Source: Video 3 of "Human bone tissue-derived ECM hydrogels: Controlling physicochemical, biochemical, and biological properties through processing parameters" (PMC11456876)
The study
The authors demineralize and decellularize human trabecular bone, sort the powder by particle size (45–250, 250–1000 or 1000–2000 µm), digest it with pepsin for 3, 5 or 7 days, and set the digests into gels. They then test the gels' physical properties, protein content and effects on primary human bone marrow stromal cells (HBMSCs).

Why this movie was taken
It is one of three time-lapse recordings of HBMSC behaviour. A 100 µl drop of ECM solution was gelled in the centre of a well of a 12-well tissue culture plate, and HBMSCs were seeded at 10,000 per well, so that plastic and gel could be compared. The gels for the cell tests came from 7-day digests of the three powder sizes; by file order this may be the 1000–2000 µm gel, but no label confirms it. Single greyscale transmitted-light view, with no fluorescent marker described. Images were taken every 6 min for up to 24 h at 37 °C and 5% CO2; no clock or scale bar is visible in the first and last frames. The areas of plastic and gel are not labelled.

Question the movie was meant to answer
How do HBMSCs behave over time on the plastic and on the gel, in shape, position and contact with one another?

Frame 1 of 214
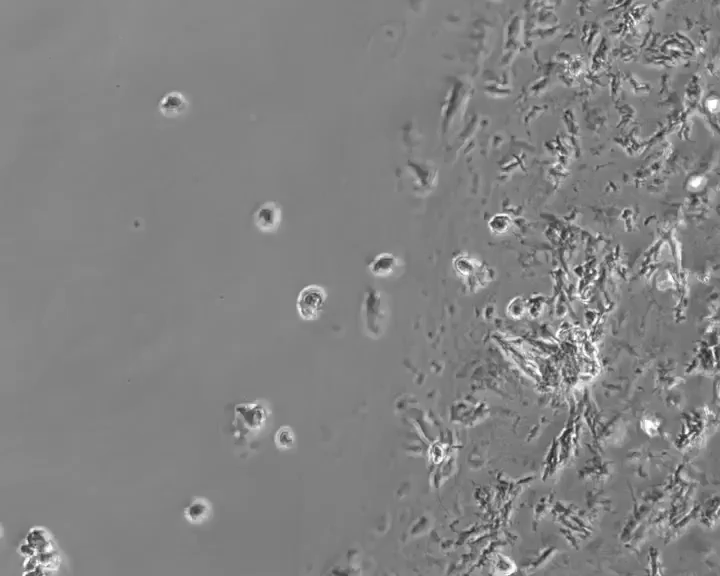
Human bone marrow stromal cells have just been seeded across what is probably the edge of a bone ECM gel, with bare culture plastic beside it; the areas are unlabelled, so I infer this from the smooth ground on one side and the dense fibrous fragments on the other. The gel is probably mostly collagen I, re-assembled after pepsin digestion, and the coarse pieces are likely bone matrix that the digestion left incomplete.

Stromal cells need anchorage. In other work they hold plastic through integrins bound to adsorbed serum proteins such as fibronectin and vitronectin, and hold collagen through integrins such as α2β1. Actin polymerisation then spreads them, and myosin contraction lets them polarise, crawl and pull on soft fibres. The experiment asks how the two surfaces change their shape, movement and contact with one another.

At this moment most cells have barely begun to adhere. On the plastic they are round, refractile and mostly solitary, with no long processes, as expected of cells recently detached and seeded; one is more angular, and a clump sits apart. Similar round cells lie among the matrix fragments, two of them touching, but fragments can mimic cells here. Bright, blurred bodies deeper in the gel area are possibly cells resting at another height.

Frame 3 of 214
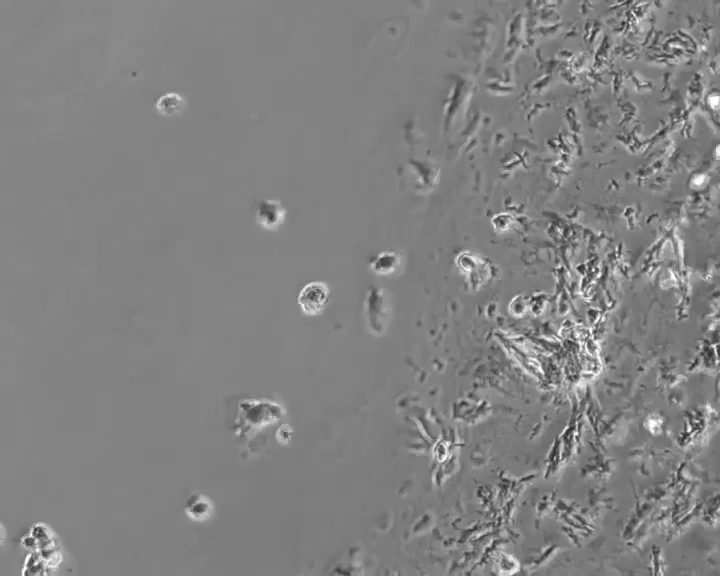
The first cells on the plastic are moving from initial attachment to active spreading, and they are not doing so in step. Over about 12 minutes, the cell that was already angular widens and flattens, pushing its margin toward the small round cell beside it until the two nearly meet. A change this fast probably reflects actin-driven protrusion stabilised by new integrin adhesions. The small neighbour stays round, so the approach could be chance rather than a response to it.

The uppermost solitary cell becomes slightly oval but keeps its bright rim, so it is still tall and barely attached. Most other cells there also remain round, perhaps because they settled later or recovered more slowly from detachment.

Among the matrix fragments, one round cell near the gel edge looks slightly more angular, but the touching pair is unchanged. The fragments keep their arrangement, so there is no visible sign yet of cells pulling on the matrix.

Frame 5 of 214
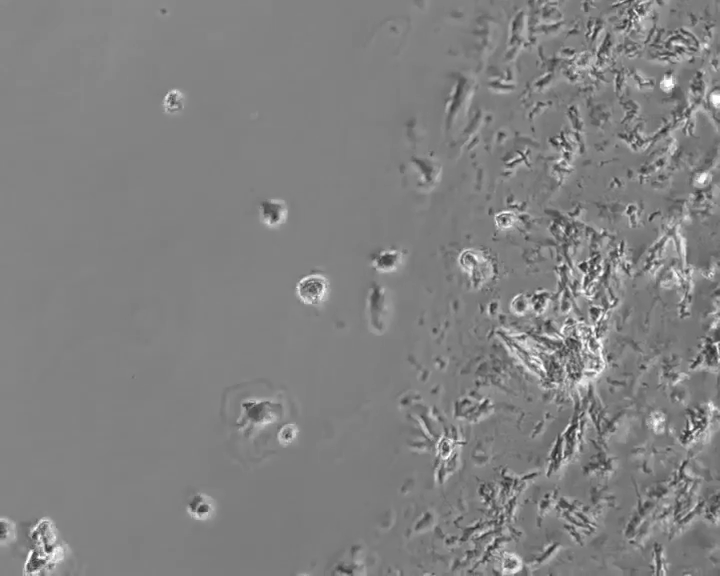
The leading cell on the plastic has now spread fully outward, putting out a broad, very thin lamella on nearly all sides and taking a "fried-egg" shape. Its thicker body, which probably holds the nucleus, stays almost the same size, so the growth is at the margin. Over 12 minutes this sheet goes from a faint rim to a wide skirt, probably driven by branched actin pushing the membrane while new adhesions anchor it. Spreading this evenly suggests the cell has no chosen front yet. The sheet reaches the small round neighbour, which remains rounded.

The other solitary cells on plastic still lag, and the uppermost one stays compact and rounded.

At the gel edge, one cell's granular fan looks broader beside its round body, possibly early spreading on matrix. A bright body deeper over the gel has appeared too abruptly for crawling; it is probably a loose cell drifting. The fragments show no clear pulling.

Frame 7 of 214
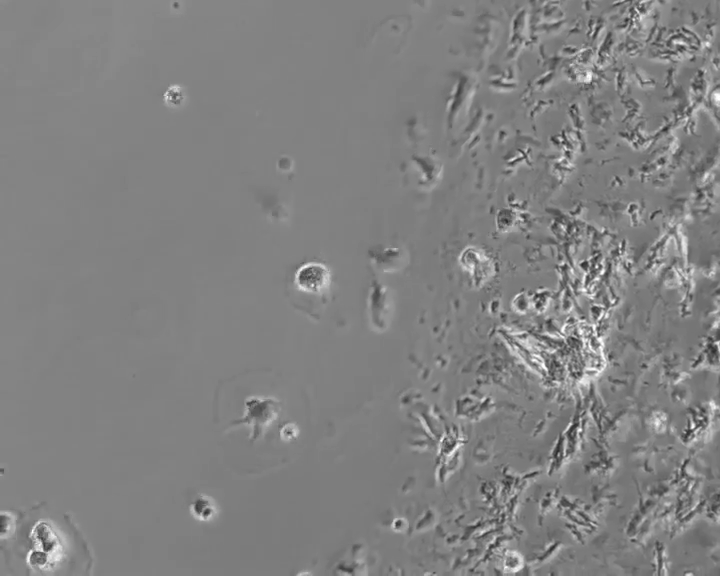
Spreading is now beginning in more of the stromal cells on the plastic. The large round cell near the middle sends a thin lamella out from one side while its body stays tall and bright, and the clump extends a wide sheet that was just detectable six minutes earlier. Staggered starts like these suggest that each cell must build up enough adhesions before actin can push its edge out. The first spreader's lamella grows wider and fainter, and its body becomes star-shaped with radial ridges, possibly actin bundles or folds; its small neighbour stays round.

The round cell above the middle one collapses from a tall body to a faint dark patch within about 12 minutes, one half before the other, while its neighbours stay sharp. That points to spreading rather than loss of focus, and a small round body lies beside it afterwards, possibly a shed bleb. The round cell at the gel border also begins to lose its rim.

Among the fragments, another round cell becomes darker and wider within about six minutes, probably flattening onto matrix. A bright body over the gel shifts again, supporting loose drift. The fragments still show no clear pulling.

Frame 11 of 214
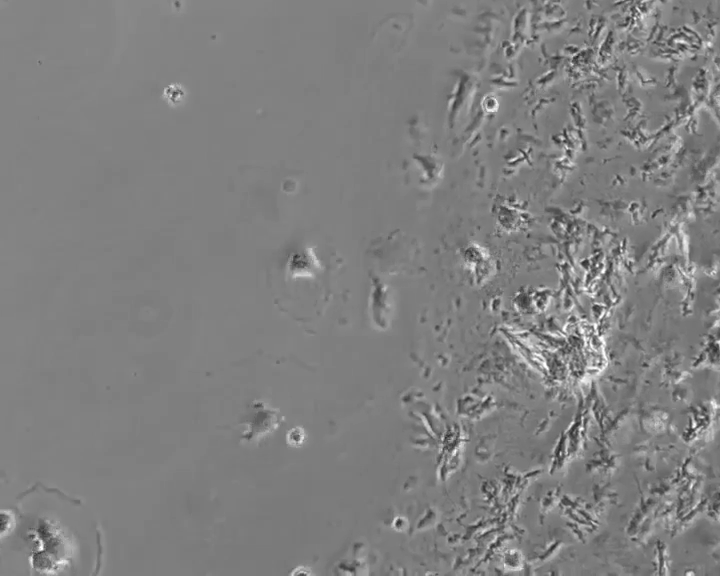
Spreading has become the common behaviour on both surfaces over these 24 minutes. On the plastic, the large middle cell first widens its lamella while its body stays round, then its body drops quickly into a low, angular mound. This order suggests that adhesions secure the thin margin before the cortex yields and the body flattens. The clump's sheet keeps advancing, with a dark, uneven edge that is probably ruffling, and its bodies lose their bright rims. The first spreader draws in its radial ridges, and its sheet is now too thin to follow.

The cell at the gel border becomes a broad, thin outline, and the lowest solitary cell on the plastic loses its tall body within about 12 minutes, leaving a faint low patch in place. Both have probably spread.

Among the fragments, one cell broadens into a granular patch, and one of the touching pair abruptly darkens and loses its rim, probably flattening onto matrix. A still-round cell travels toward the gel edge and then slows, which suggests rolling or drifting rather than crawling. The fragments hold their arrangement.

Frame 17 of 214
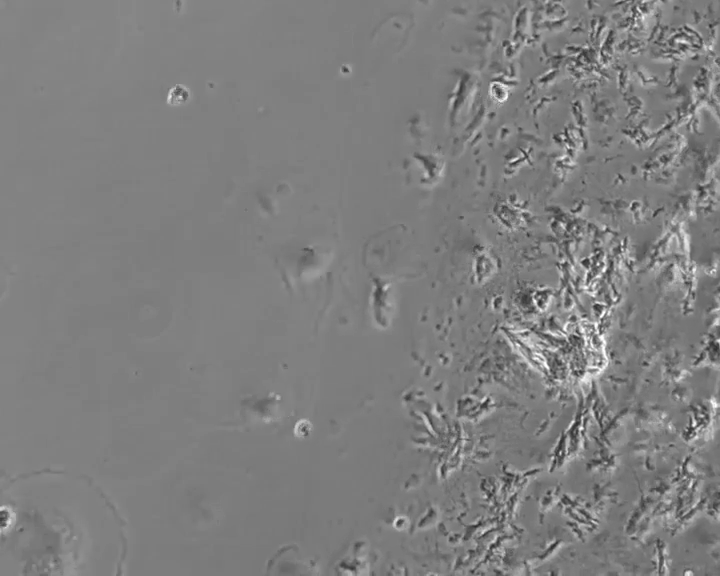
The earliest spreaders on plastic are leaving the even "fried-egg" stage and beginning to polarise. Over these 36 minutes the large middle cell's rounded lamella gives way to long, inward-curving edges ending in thin tails, while its angular body sinks to a faint mound. Actin bundles under myosin tension between fewer, stronger adhesions would probably produce such edges. The first spreader also extends a faint, straight process, away from its still-round neighbour.

Other cells are at earlier stages. The clump's sheet keeps widening as its bodies flatten almost from view, though a round body beside it remains bright. A round cell at the lower border of the field loses its rim and becomes a thin, domed outline.

At the gel edge, the cell beside the granular patch loses its tall body, probably by thinning over matrix, and another bright cell among the fragments vanishes abruptly, by flattening or drifting off. One round cell shuttles back and forth without spreading, which suggests loose attachment. The matrix shows no clear pulling.

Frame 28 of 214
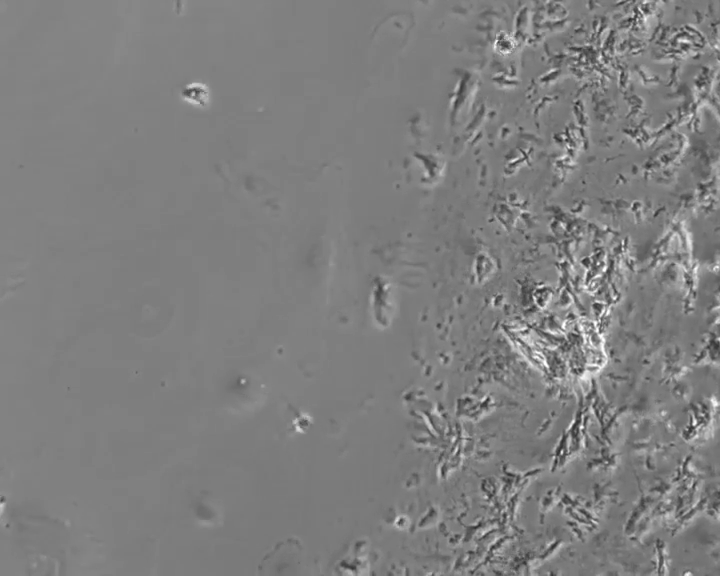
The stromal cells on plastic are moving from spreading into shape change and early migration, while the late ones start to break their round form. Over these 66 minutes the first spreader's body shifts away from the gel and becomes a compact dome, and its earlier straight process is no longer visible, suggesting it was not a settled front. The middle cell flattens to a faint streak. The clump's broad rounded margin fades within about 24 minutes, probably by thinning or retracting.

The uppermost cell elongates early, then becomes angular. The first spreader's small neighbour stays round until the last 24 minutes, then lengthens and puts out short spikes, probably as adhesions begin to hold its protrusions.

At the gel edge, a rounded thin sheet gives way to straight parallel ridges, possibly tensed actin bundles or folds. The unspread round cell among the fragments travels along the gel edge, mostly early, with a briefly lumpy outline; blebbing is possible. The fragments still show no clear pulling.

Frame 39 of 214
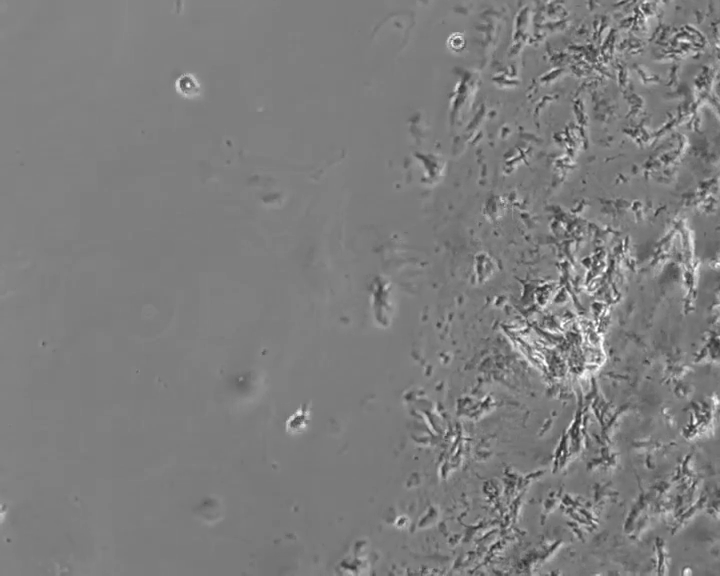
The stromal cells are now diverging: flattened ones reorganise into polarised shapes, while late ones still cannot hold a spread form. Over these 66 minutes one of the cells that flattened early on the plastic, now nearly invisible, extends a long, thin process toward the gel, mostly in the second half, while its low body stays almost in place. Actin probably drives the tip forward; the process ends near the flattened middle cell's margin, so contact is possible and attraction to matrix is not shown.

The uppermost cell loses its angles and ends up round and refractile, so its adhesions probably gave way. The first spreader's small neighbour alternates between compact and elongated, then enlarges with short processes.

The unspread gel-edge cell moves onto clearer ground, mostly in one quick step, and ends smooth and round, still consistent with loose attachment.

Among the fragments, the flattened cell of the former touching pair becomes a dark, angular patch with sharp points, probably gripping matrix. The granular cell that spread early nearby changes outline and begins to shift toward the gel border, while the fragments around it keep their shapes, so this is cell movement rather than pulled matrix.

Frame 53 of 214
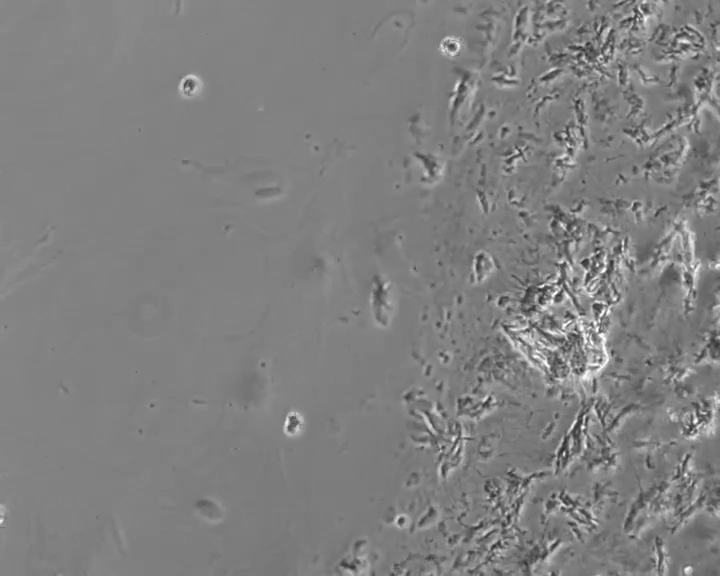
The flat stromal cell on plastic is changing its polarity, so its earlier extension toward the gel was not a lasting commitment. Over these 84 minutes it puts out a process on the side away from the gel. For a time it has both arms, then the gel-side one fades to scattered dots, possibly membrane left behind by retraction. Competing actin-rich ends probably pull on one body until one side's adhesions release.

The first spreader drops its domed body abruptly about midway and leaves a line of beads on the side away from the gel, probably remnants of a retracted margin. Its neighbour withdraws its processes within about 12 minutes and stays compact; the uppermost and gel-edge cells also remain round. Another very flat cell enters from the plastic side, its straight parallel ridges probably tensed actin bundles or retraction fibres.

Over the gel, the granular cell crawls toward the border, covering about one round cell's width since frame 28, and ends as a narrow sliver. The pointed cell beside the large mass grows fine radiating spikes. Fragments on the plastic side of the strands below that mass creep toward them by a fraction of a cell width, while distant fragments barely move. That favours local pulling, although no pulling cell can be identified.

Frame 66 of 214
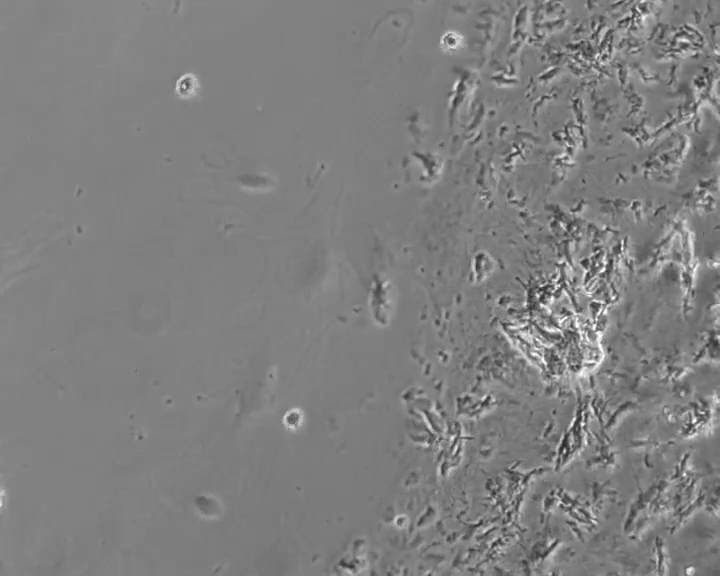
The flattened stromal cells on plastic now crawl and reshape, confirming that they are the motile population while the round cells stay behind. Over these 78 minutes the cell that had swapped ends slides its spindle-shaped body away from the gel by roughly half a round cell's width. The straight process on that side becomes a faint curved edge, probably a tip broadening into a thin lamella.

The scattered dots behind it gather midway into a small tapered tip with fine lines leading toward the flattened middle cell, so they more likely belong to that cell's protrusion than to membrane left by retraction. The first spreader's low, shadowy body narrows into a tapered form, probably polarising. Its small neighbour briefly becomes angular, then ends smooth and round.

Over the gel, the sliver re-spreads into a granular outline and keeps crawling along the border side. The pointed cell beside the large mass keeps its fine spikes. Fragments beside the strands below that mass continue to edge toward them, which slightly strengthens the case for local traction, but no pulling cell can be identified there. The wider matrix holds its arrangement.

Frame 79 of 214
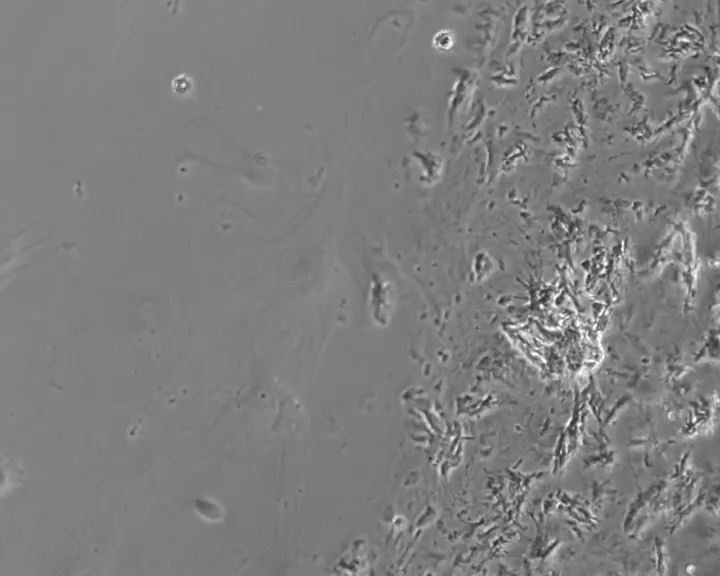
Two of the late stromal cells on plastic finally spread. The first spreader's small neighbour stays compact for most of these 78 minutes, shrinks over the last half hour, then loses its bright rim in one six-minute step and ends as a thin fan with internal ridges. The first spreader's flat body stays visible against it. At the field's outer border, the round body that lay beside the clump flattens into a spiky margin. Adhesions probably became strong enough for actin to flatten both. The uppermost and gel-edge cells remain round, which shows how uneven anchorage still is.

The crawling spindle cell lowers its body into a faint sheet about midway, then sends two straight processes away from the gel, one of them toward the uppermost round cell, so its curved front gives way to narrower leading ends.

Over the gel, the granular cell crawls about one and a half round-cell widths farther since frame 53 and ends as a narrow bright edge beside a large fragment. Fragments on both sides of the strands below the large mass now move toward them, while distant fragments barely shift. This makes local cell traction likelier than relaxation of the whole gel, although no pulling cell is visible there.

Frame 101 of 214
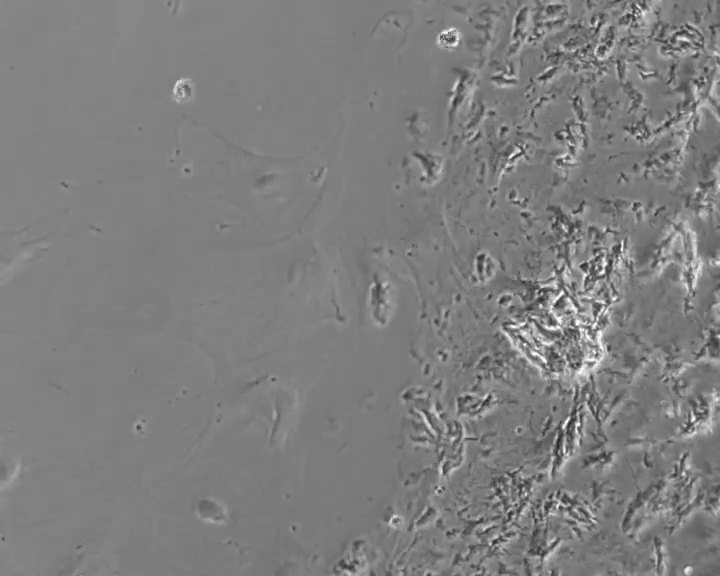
Matrix fragments are still being drawn together below the large mass, and this is the clearest sign of traction so far. By the end of these 132 minutes, fragments on the plastic side of the strands have moved toward them by about 0.4 of a round cell's width in total, and those on the far side have moved back to meet them. Myosin tension passed through integrins to collagen fibres would do this. A diffuse dark patch, possibly a cell body, gathers beside the strands.

Beside the large mass, the spiky cell lengthens: its spikes first line up into a streak toward the nearby oval fragment, then fill in as a sheet. Higher in the gel, the crawling cell rounds the large fragment and flattens against it, with a long tapered margin; the fragment keeps its shape, so it is not being stretched. About midway a long, thin, straight process appears along the gel edge.

On plastic, the spindle cell's process toward the uppermost round cell lengthens, then the cell widens into a polygon with long, inward-curving edges, probably tensed actin arcs between a few strong adhesions. Contact is possible, but the round cell does not spread. The late spreader's fan narrows into a ridged, elongated form. The uppermost and gel-edge round cells end with uneven outlines, perhaps blebbing.

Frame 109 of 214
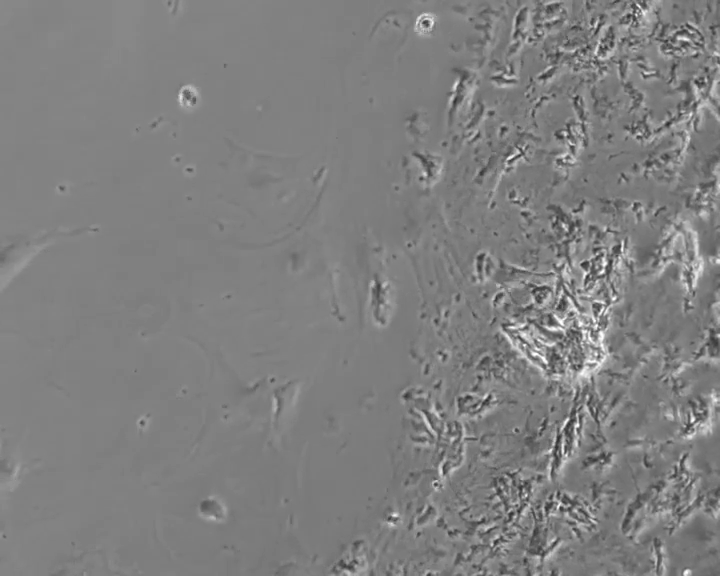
A stromal cell now probably bridges the gel-edge matrix. Beside the large mass, the spiky cell's new sheet opens over these 48 minutes into a pale web with inward-curving edges, running to the oval fragment and most distinct at the end. Tensed actin between a few anchors would give this shape. Higher up, the crawling cell's tapered margin becomes longer and straighter as its granular body draws away from the large fragment, so this cell is probably stretching between two holds. Most fragments hold their place, and those drawn toward the lower strands stay displaced.

On plastic, the polygonal cell withdraws the corner that pointed toward the uppermost round cell, mostly about midway, leaving small specks that may be retraction remnants. Any contact there did not last. The ridged flat cell at the field's outer border draws its several ridges into one long tapered process toward the gel, probably a single front winning out. The first spreader, still lying against its late neighbour, extends a faint arm away from the gel.

The uppermost and gel-edge cells keep changing outline and shifting without spreading, still consistent with blebbing and weak anchorage.

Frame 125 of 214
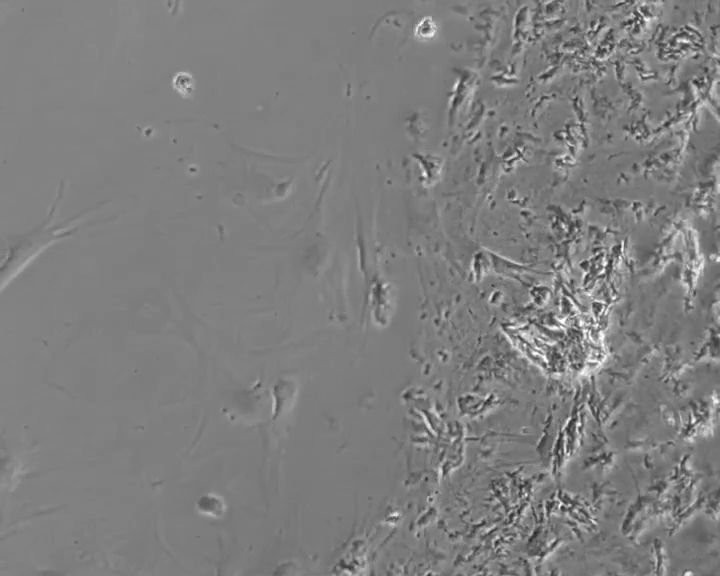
Stromal cells over the matrix hold their tension below the large mass while another changes shape above it. During these 96 minutes the crawling cell higher in the gel first draws into a dark, elongated body, then flattens again as its tapered margin fades beside an unchanged fragment. The web-like sheet beside the large mass keeps its span and gains a firmer edge. Below that mass, the diffuse dark patch condenses late beside the strands, with fine straight lines running to the edge fragments, probably a cell body with tensed processes. Nearby fragments stay displaced toward it, which makes it a candidate for the pulling cell.

On plastic near the gel border, a narrow dark body with straight processes emerges gradually, parallel to that border; guidance by the edge is possible.

The polygonal cell loses its long curved front while its body becomes more raised, suggesting retraction. The outer-border cell advances and, late on, branches into several processes, so my single winning front was premature. The uppermost and gel-edge cells remain round.

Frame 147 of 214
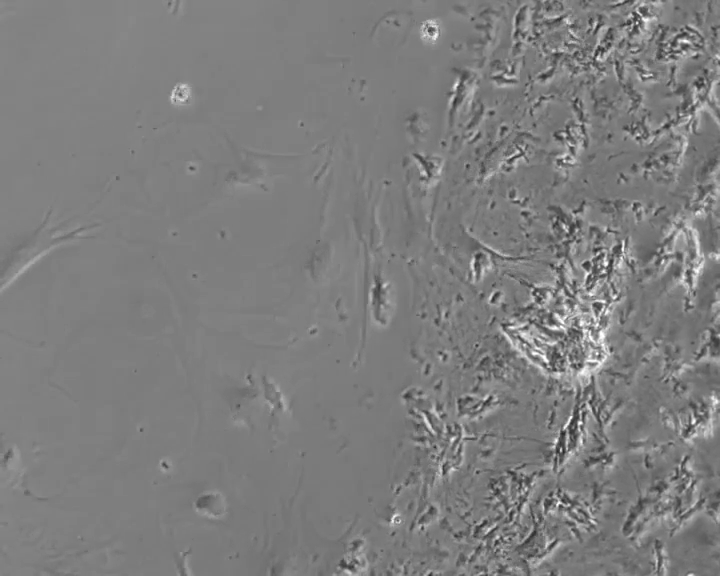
Stromal cells over the matrix are now repositioning under tension that probably holds. Below the large mass, the dark patch merges with the aligned strands within about 24 minutes, and the bundle then stays narrow for the rest of these 132 minutes, with the flanking fragments still drawn in. A cell has probably crawled onto fibres that it keeps under tension, since fine straight lines still run from there to the edge fragments. Beside the large mass, the web-like sheet gradually moves off the oval fragment, and its curved edge now sweeps past it toward the plastic. That fragment was therefore probably not a fixed anchor.

Along the gel border, the narrow cell's body fades while a thin process lengthens beside the granular patch, still parallel to the edge, which fits contact guidance.

On plastic, the polygonal cell moves away from the gel and flattens again late, so its retraction was part of a cycle. The late spreader shrinks into a knobbly form beside the first spreader, probably losing adhesions. A slender, elongated cell enters at the lower border of the field, already polarised. The uppermost and gel-edge cells remain round.

